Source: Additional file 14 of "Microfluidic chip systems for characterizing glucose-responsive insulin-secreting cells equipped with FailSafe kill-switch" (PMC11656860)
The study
The authors made a cell line from mouse pancreatic beta cells by interrupted reprogramming, then linked a suicide gene (HSV-thymidine kinase, TK) and mCherry to the cell-division gene Cdk1. TK is meant to make the prodrug ganciclovir (GCV) toxic to dividing cells. They test these cells on microfluidic chips.

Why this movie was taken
It is one of a series at 0, 1, 20 and 50 µM GCV; this one is 20 µM. Cells sit in alginate gel in a central chamber (550 µm wide), separated by micropillars from two side channels carrying flowing medium. Confocal time-lapse. Top row: mCherry (red, reporter, read as live cells), DAPI in the medium (blue, stains dead cells), and both combined. Below each, a plot builds with time: red area, blue area (µm²), and apparent cell viability (%). The printed clock runs from 0.00 to 130.67 h. No scale bar; chip parts are not labelled in the frames.

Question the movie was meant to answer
Do the red and blue signals, and the viability index computed from them, change over time at 20 µM GCV, and if so when and where?

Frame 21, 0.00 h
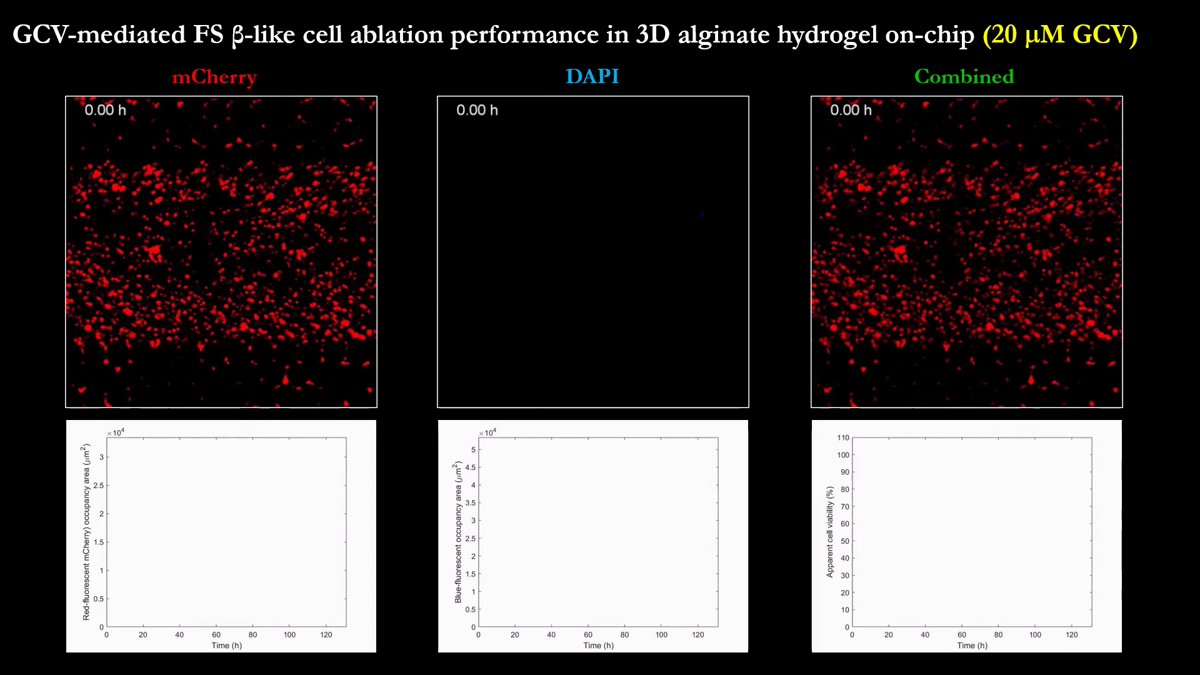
These are beta-like cells held in alginate gel, and the experiment asks whether their kill-switch destroys them. In cycling cells, Cdk1 drives entry into mitosis; here its expression also brings TK and mCherry, so mCherry-positive cells should be those carrying the switch. From other work, TK adds the first phosphate to GCV and cellular kinases complete the triphosphate. GCV keeps a 3' hydroxyl, so it can be built into nascent DNA, where it distorts the strand and can lead to breaks and death [PMC8834506]. Killing should therefore be slow and depend largely on cells passing through S phase, while medium in the side channels supplies GCV and DAPI by diffusion through the gel. DAPI enters readily once a membrane fails and then binds DNA, so it reports late death. Fading mCherry alone would be ambiguous, since a cell leaving the cycle may also lose it.

At 0.00 h the population appears largely intact: many mCherry-positive cells, single or in small clusters, fill a broad band that is probably the central chamber, with sparser cells on both sides, apparently lodged in the gaps between rows of round micropillars. Only one faint DAPI spot is visible, so few cells have detectably leaky membranes, although DAPI may not yet have fully penetrated the gel. The plots are still empty, so no viability value can be read yet.

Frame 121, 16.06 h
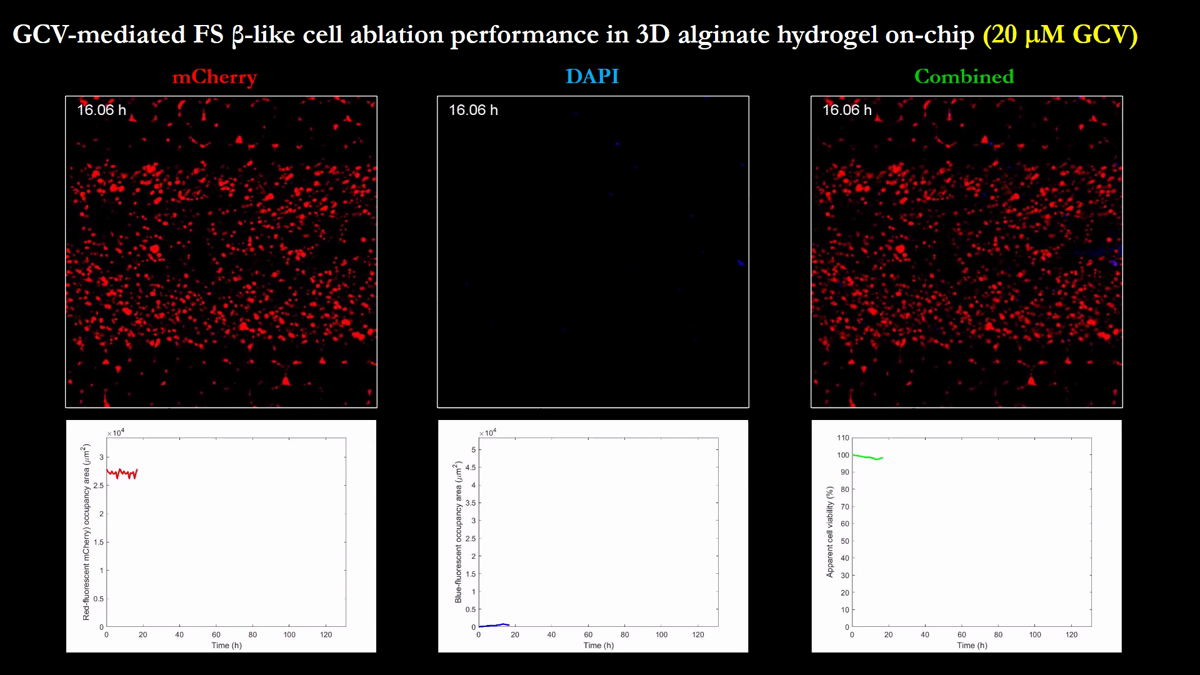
The population is still in a lag: the cells have had 16 h in 20 µM GCV and almost none have died. Plotted mCherry area only flickers around 2.7 × 10⁴ µm², and most cells and clusters in the central band stay in place in the gel, so the plot shows neither net loss nor growth. The cells between the pillars differ slightly: their mCherry spreads, most clearly on one side, through growth, reporter expression or settling into the optical plane. Only about ten nuclei carry even faint DAPI. A diffuse streak of DAPI-channel signal also develops from about 10 h midway across the band at one end of the field. It has no nuclear outlines and only one bright compact body beside it by 16 h, so it may be released DNA, debris or background rather than a group of dead cells. Apparent viability slips to just under 98% near 13 h and is about 98% now, as expected if the index is mCherry area over mCherry plus DAPI area.

Slow delivery is an unlikely cause, since small molecules generally cross a few hundred micrometres of alginate within minutes to an hour. More probably, cells must still enter S phase and accumulate DNA damage. Stable mCherry could mask early arrest, and these few deaths may be background rather than GCV killing.

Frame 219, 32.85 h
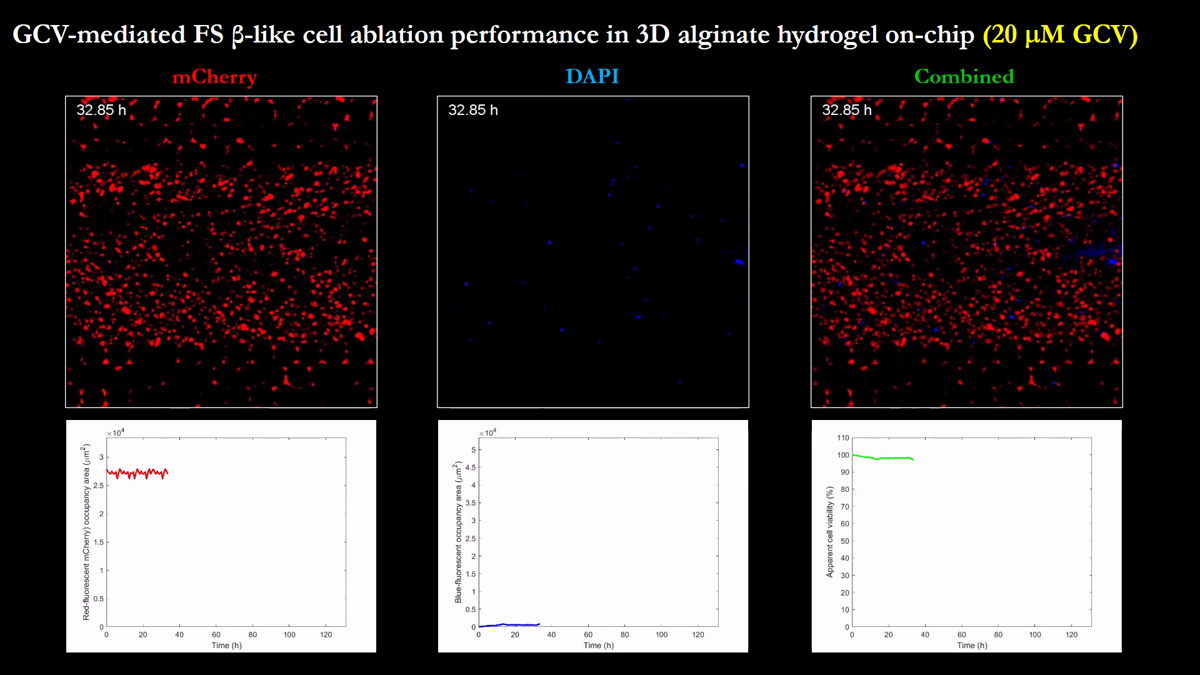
Cell death is starting to spread thinly through the population, but most of the cells are still in the lag. From about 24 h, DAPI-positive nuclei emerge one by one across the central band, and by 32.85 h a few dozen are visible, while the earlier diffuse DAPI streak grows brighter. The nuclei do not advance inward from the channels, which fits cells dying on their own schedules, probably as each reaches S phase and accumulates damage, better than a delivery front. DAPI area stays nearly flat until a slight rise at the end, so some of these nuclei may be ones already leaky and still loading dye.

Plotted mCherry area holds near 2.7 × 10⁴ µm², and viability is about 97–98%. Losing this few cells would be hidden in the mCherry flicker. The cells between the pillars gain mCherry, to roughly 1.4–1.6 times their starting area, so reporter expression or growth continues there despite the drug, unless more of those cells have come into the optical plane. In the central band, the absence of net growth could mean early arrest or simply slow division in alginate. The companion chip without GCV shows almost no DAPI-positive nuclei at this time, so even these early deaths probably exceed background, although the chips differ in cell density.

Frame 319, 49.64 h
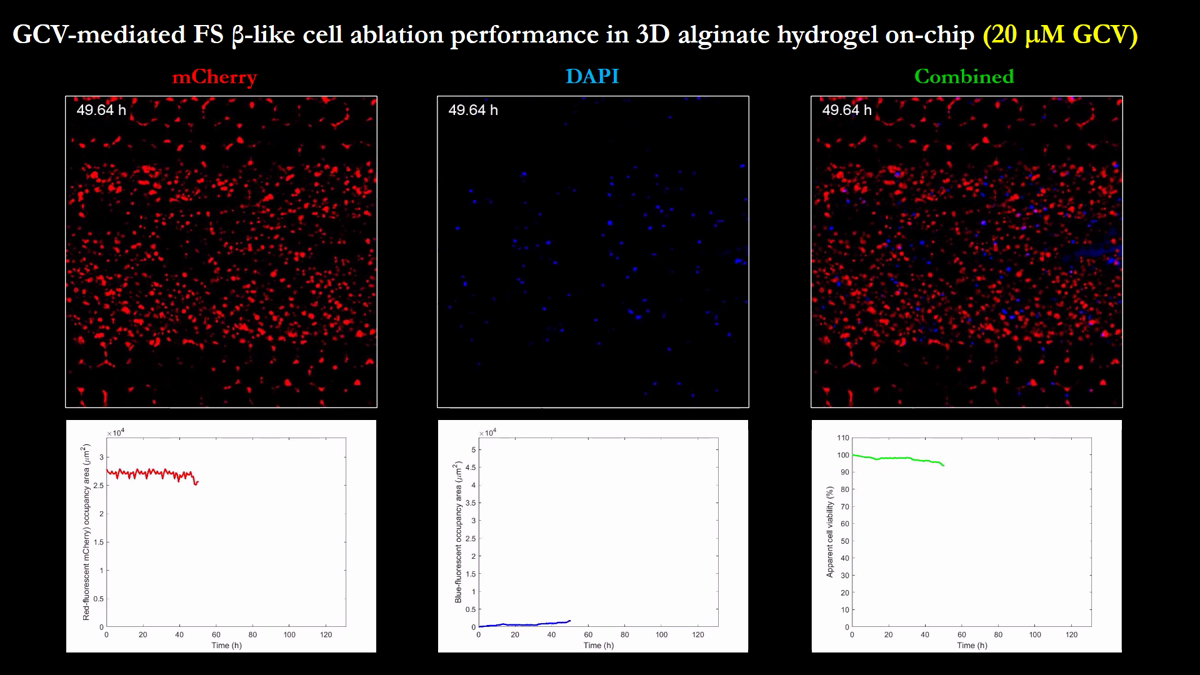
The population is leaving its lag. More cells are losing membrane integrity, and deaths now outpace the earlier trickle. DAPI area climbs slowly after about 33 h and a little faster after about 45 h, reaching roughly 0.17–0.19 × 10⁴ µm², as new nuclei light up among those already stained. They remain scattered through the central band. For the local amount of mCherry they are about twice as frequent in its interior as along its two pillar-side margins, and they are commoner toward the end of the field with the early streak. This again argues against a killing front from the channels.

The drop in viability to about 94% comes mostly from DAPI. Plotted mCherry area dips to about 2.5 × 10⁴ µm² only in the last few hours, barely below its earlier flicker, so reporter loss is only tentative. Most cells keep their mCherry. Between the pillars, cells have instead gained it, to about twice the starting area on one side and one and a half times on the other. This suggests growth or continued reporter expression there, though a change in the plane imaged could contribute.

A gradual, unsynchronised rise over days fits replication-dependent GCV toxicity, with cells probably arresting before they lyse. Poorer oxygen or nutrient supply in the interior could also contribute.

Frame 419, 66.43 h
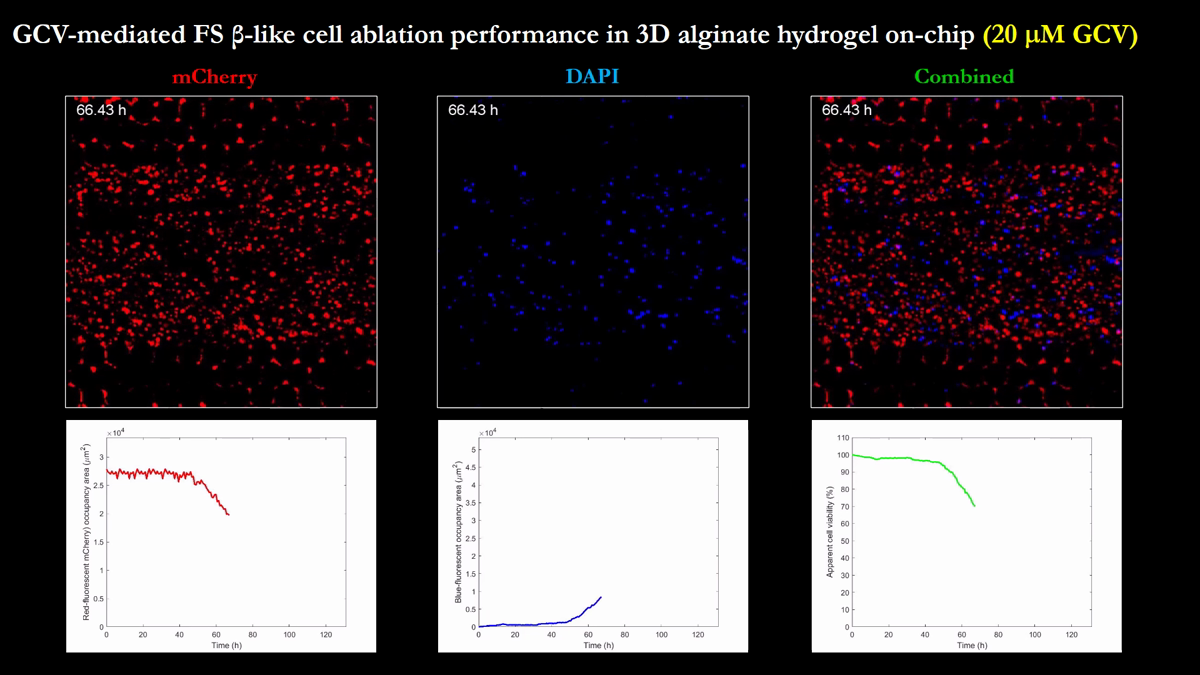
The population has gone from scattered deaths to sustained killing. Cells now lose mCherry as others take up DAPI: mCherry area falls from about 2.55 to 2.0 × 10⁴ µm², while DAPI area rises about fivefold to roughly 0.85 × 10⁴ µm². The mCherry loss flagged as tentative at 49.64 h is therefore real. Its similar size to the DAPI gain fits cells rupturing, leaking mCherry and exposing DNA, better than bleaching or reporter shutdown alone, although summed areas cannot pair the events cell by cell. At this stage the two signals overlap hardly more than scattered spots would by chance, which also fits most cells losing visible mCherry by the time DAPI binds.

Viability steepens from about 50 h and reaches 70%, matching mCherry over mCherry plus DAPI area. A delay of two days and then a steady fall suggests that many cells have accumulated enough replication damage to die, on staggered schedules.

Deaths still concentrate inside the central band, especially toward the end with the early streak, while most cells between the pillars keep the mCherry they gained earlier. Slow cycling alone would not readily explain that gain. Crowding or poorer supply may be adding to death in the interior, or the drug may act later on the flanking cells.

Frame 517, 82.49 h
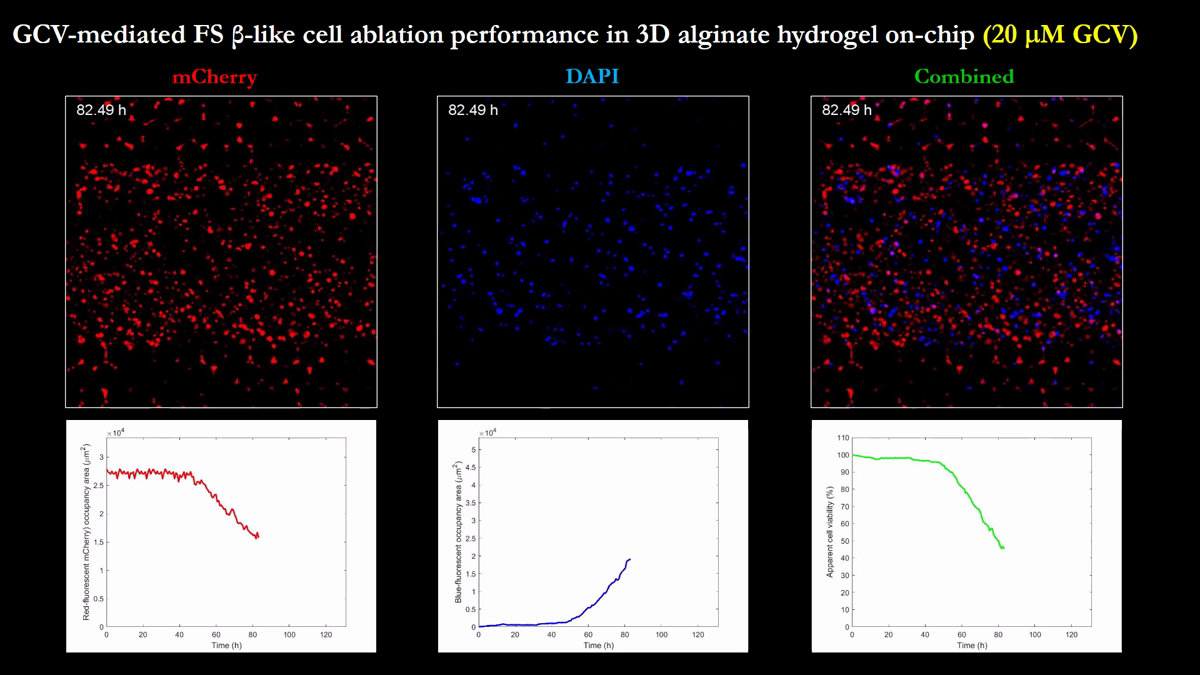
Killing has become widespread, and membrane failure is now outpacing mCherry loss. DAPI area more than doubles, from about 0.85 to 1.9 × 10⁴ µm², while mCherry area falls only from about 2.0 to 1.6 × 10⁴ µm². The rough match I used at 66.43 h to link reporter loss to rupture therefore no longer holds. Double counting of dying cells explains little of this, because only about 13% of mCherry-positive objects also carry DAPI, against 11% expected by chance. Nuclei that are still loading dye, or cells too dim in mCherry to have been counted, are likelier sources of the excess.

Apparent viability drops to about 46%, although mCherry area is still near 58% of its start, so the index is not a literal count of survivors.

DAPI-positive nuclei now fill most of the central band, including the end that lagged, so the early deaths were probably a head start rather than the only vulnerable region. Most cells between the pillars still keep mCherry. Continued asynchronous loss fits replication-dependent toxicity, with less exposed or slower-cycling cells probably persisting.

Around 77–78 h the gel itself bows sideways by about 9 µm at mid-chamber while the pillars stay fixed, probably from unequal pressure between the channels. The cells ride with it, and some may enter or leave the optical plane.

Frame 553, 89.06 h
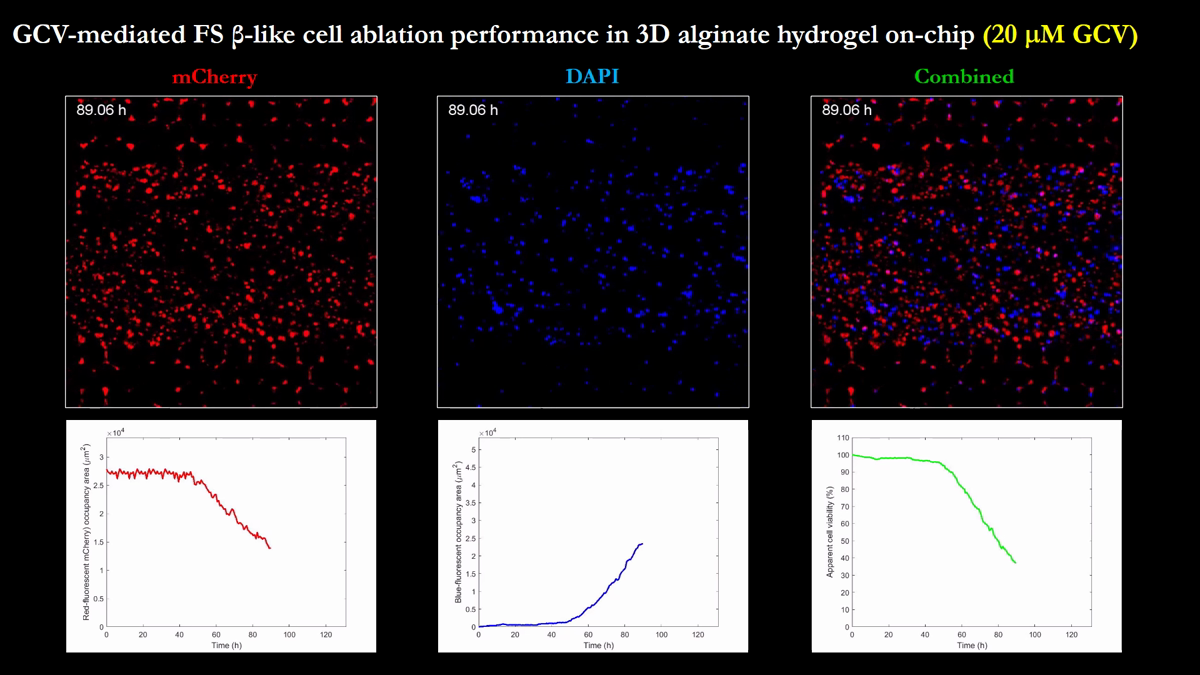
Killing continues at about its previous average pace, with no clear sign yet that the susceptible cells are running out. DAPI area rises from about 1.9 to 2.35 × 10⁴ µm², though almost all of that comes before 87 h. mCherry area drifts until about 87 h, then dips to about 1.4 × 10⁴ µm², roughly half its start, though that last step is not far above its flicker.

The two areas now add up to over a third more than the starting mCherry area. One-for-one conversion of mCherry-positive cells to DAPI-positive ones cannot explain this. Cells too dim in mCherry to count at the start, stained nuclei that brighten or spread, and some cells counted in both channels could all contribute. Viability of 37% therefore probably understates how many cells keep mCherry.

New DAPI-positive nuclei still appear among mCherry-positive neighbours throughout the central band. Between the pillars most cells keep mCherry, but about a fifth of them now also contain DAPI, so the flanks have begun to die too. Since about 50 h the plotted mCherry area has fallen by a roughly constant fraction, near 1–2% per hour. A steady risk of death per cell would be enough to produce that, without survivors becoming more vulnerable.

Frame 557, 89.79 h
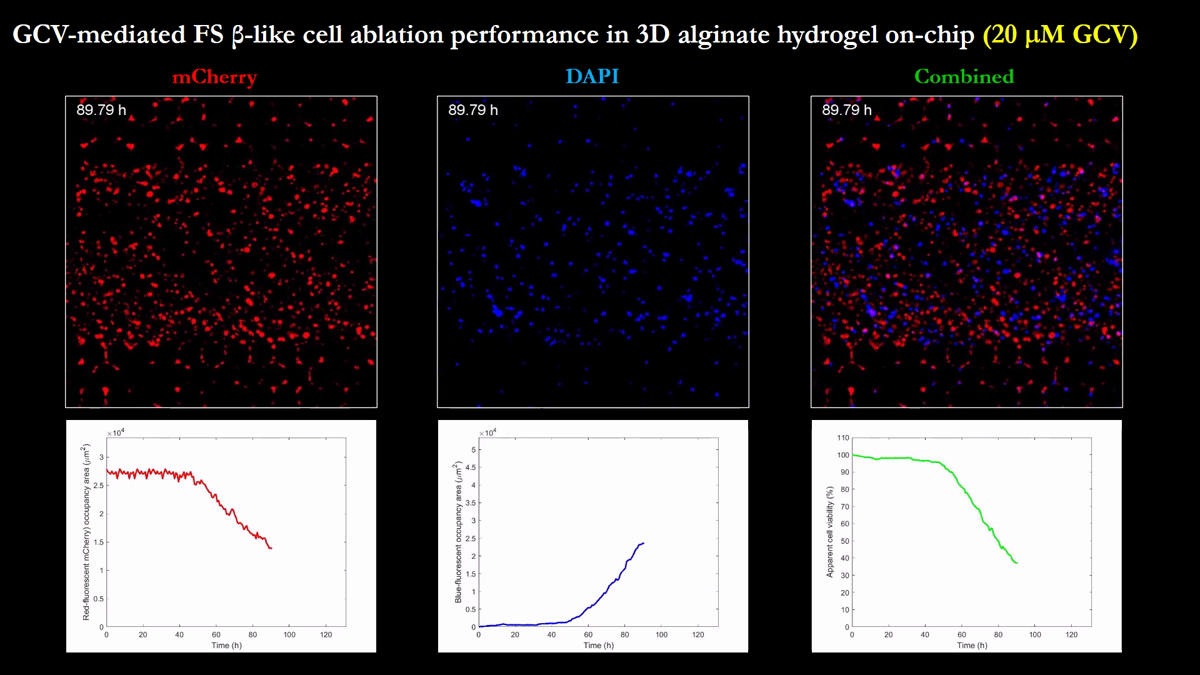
Over these 44 minutes the cells change little but their gel moves. The alginate bows sideways by about 10 µm at mid-chamber, carrying mCherry-positive cells and DAPI-positive nuclei together toward one row of pillars. The displacement fades to nothing at the pillars, which stay fixed, so this is deformation of the gel rather than a shift of the microscope field. Unequal pressure between the side channels or a softening gel could cause it; the movie reports neither. A few cells probably move into or out of the optical plane, so small steps in the areas here need not be deaths.

mCherry area stays near 1.4 × 10⁴ µm², DAPI area near 2.35 × 10⁴ µm² and viability near 37%. At the recent rate DAPI area would gain only about 0.05 × 10⁴ µm², so this is no evidence that killing has slowed.

The flank signal forms evenly spaced triangles, thin lines and arcs because it fills the gaps around round micropillars. It is probably mostly cells squeezed between the posts, since its mCherry area has changed over the days and some of these objects now contain DAPI. Scattered light could add a little. If they are cells, the flanks are part of the population, not a fixed floor under the mCherry area.

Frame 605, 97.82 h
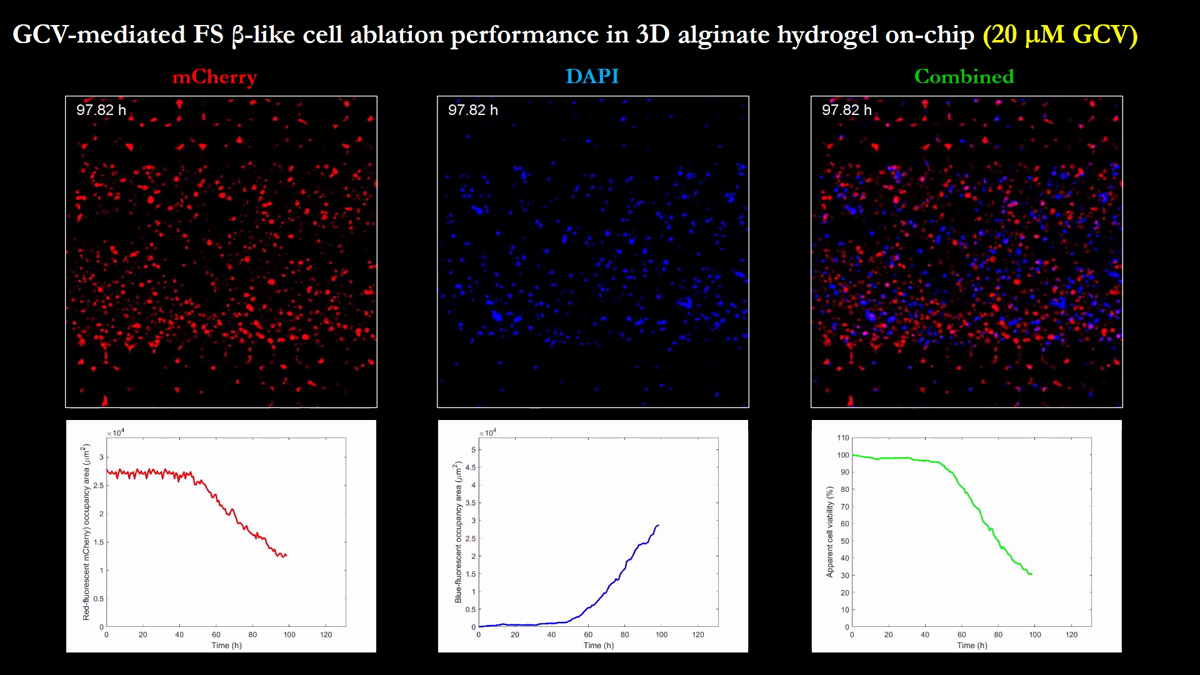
The cells keep rupturing at close to their earlier average rate while the gel bows further. DAPI area pauses near 2.4 × 10⁴ µm² until about 92 h, then climbs to about 2.9. mCherry area instead falls early, to about 1.27 × 10⁴ µm² by 93–94 h, then barely changes. Reporter loss just ahead of dye entry would fit dying cells dimming before their membranes fail. However, both steps are small and coincide with renewed bowing, which can change the cells in the optical plane.

From about 92 h mid-chamber gel travels roughly another 20–25 µm toward the same pillar row, while cells beside the pillars hardly move. This compresses the band on that side and stretches it on the other.

Apparent viability reaches about 30%, although mCherry area is still about 46% of its start. Within the central band mCherry persists best along the margin the gel is pushed toward, which keeps about four-fifths of its starting area. The opposite margin keeps less than half, no better than the interior. Closeness to the drug supply therefore does not predict survival. Part of the contrast comes from cells being carried or crowded there, although that margin was already somewhat better preserved.

Between the pillars most cells keep mCherry, but about a quarter of these objects now contain DAPI.

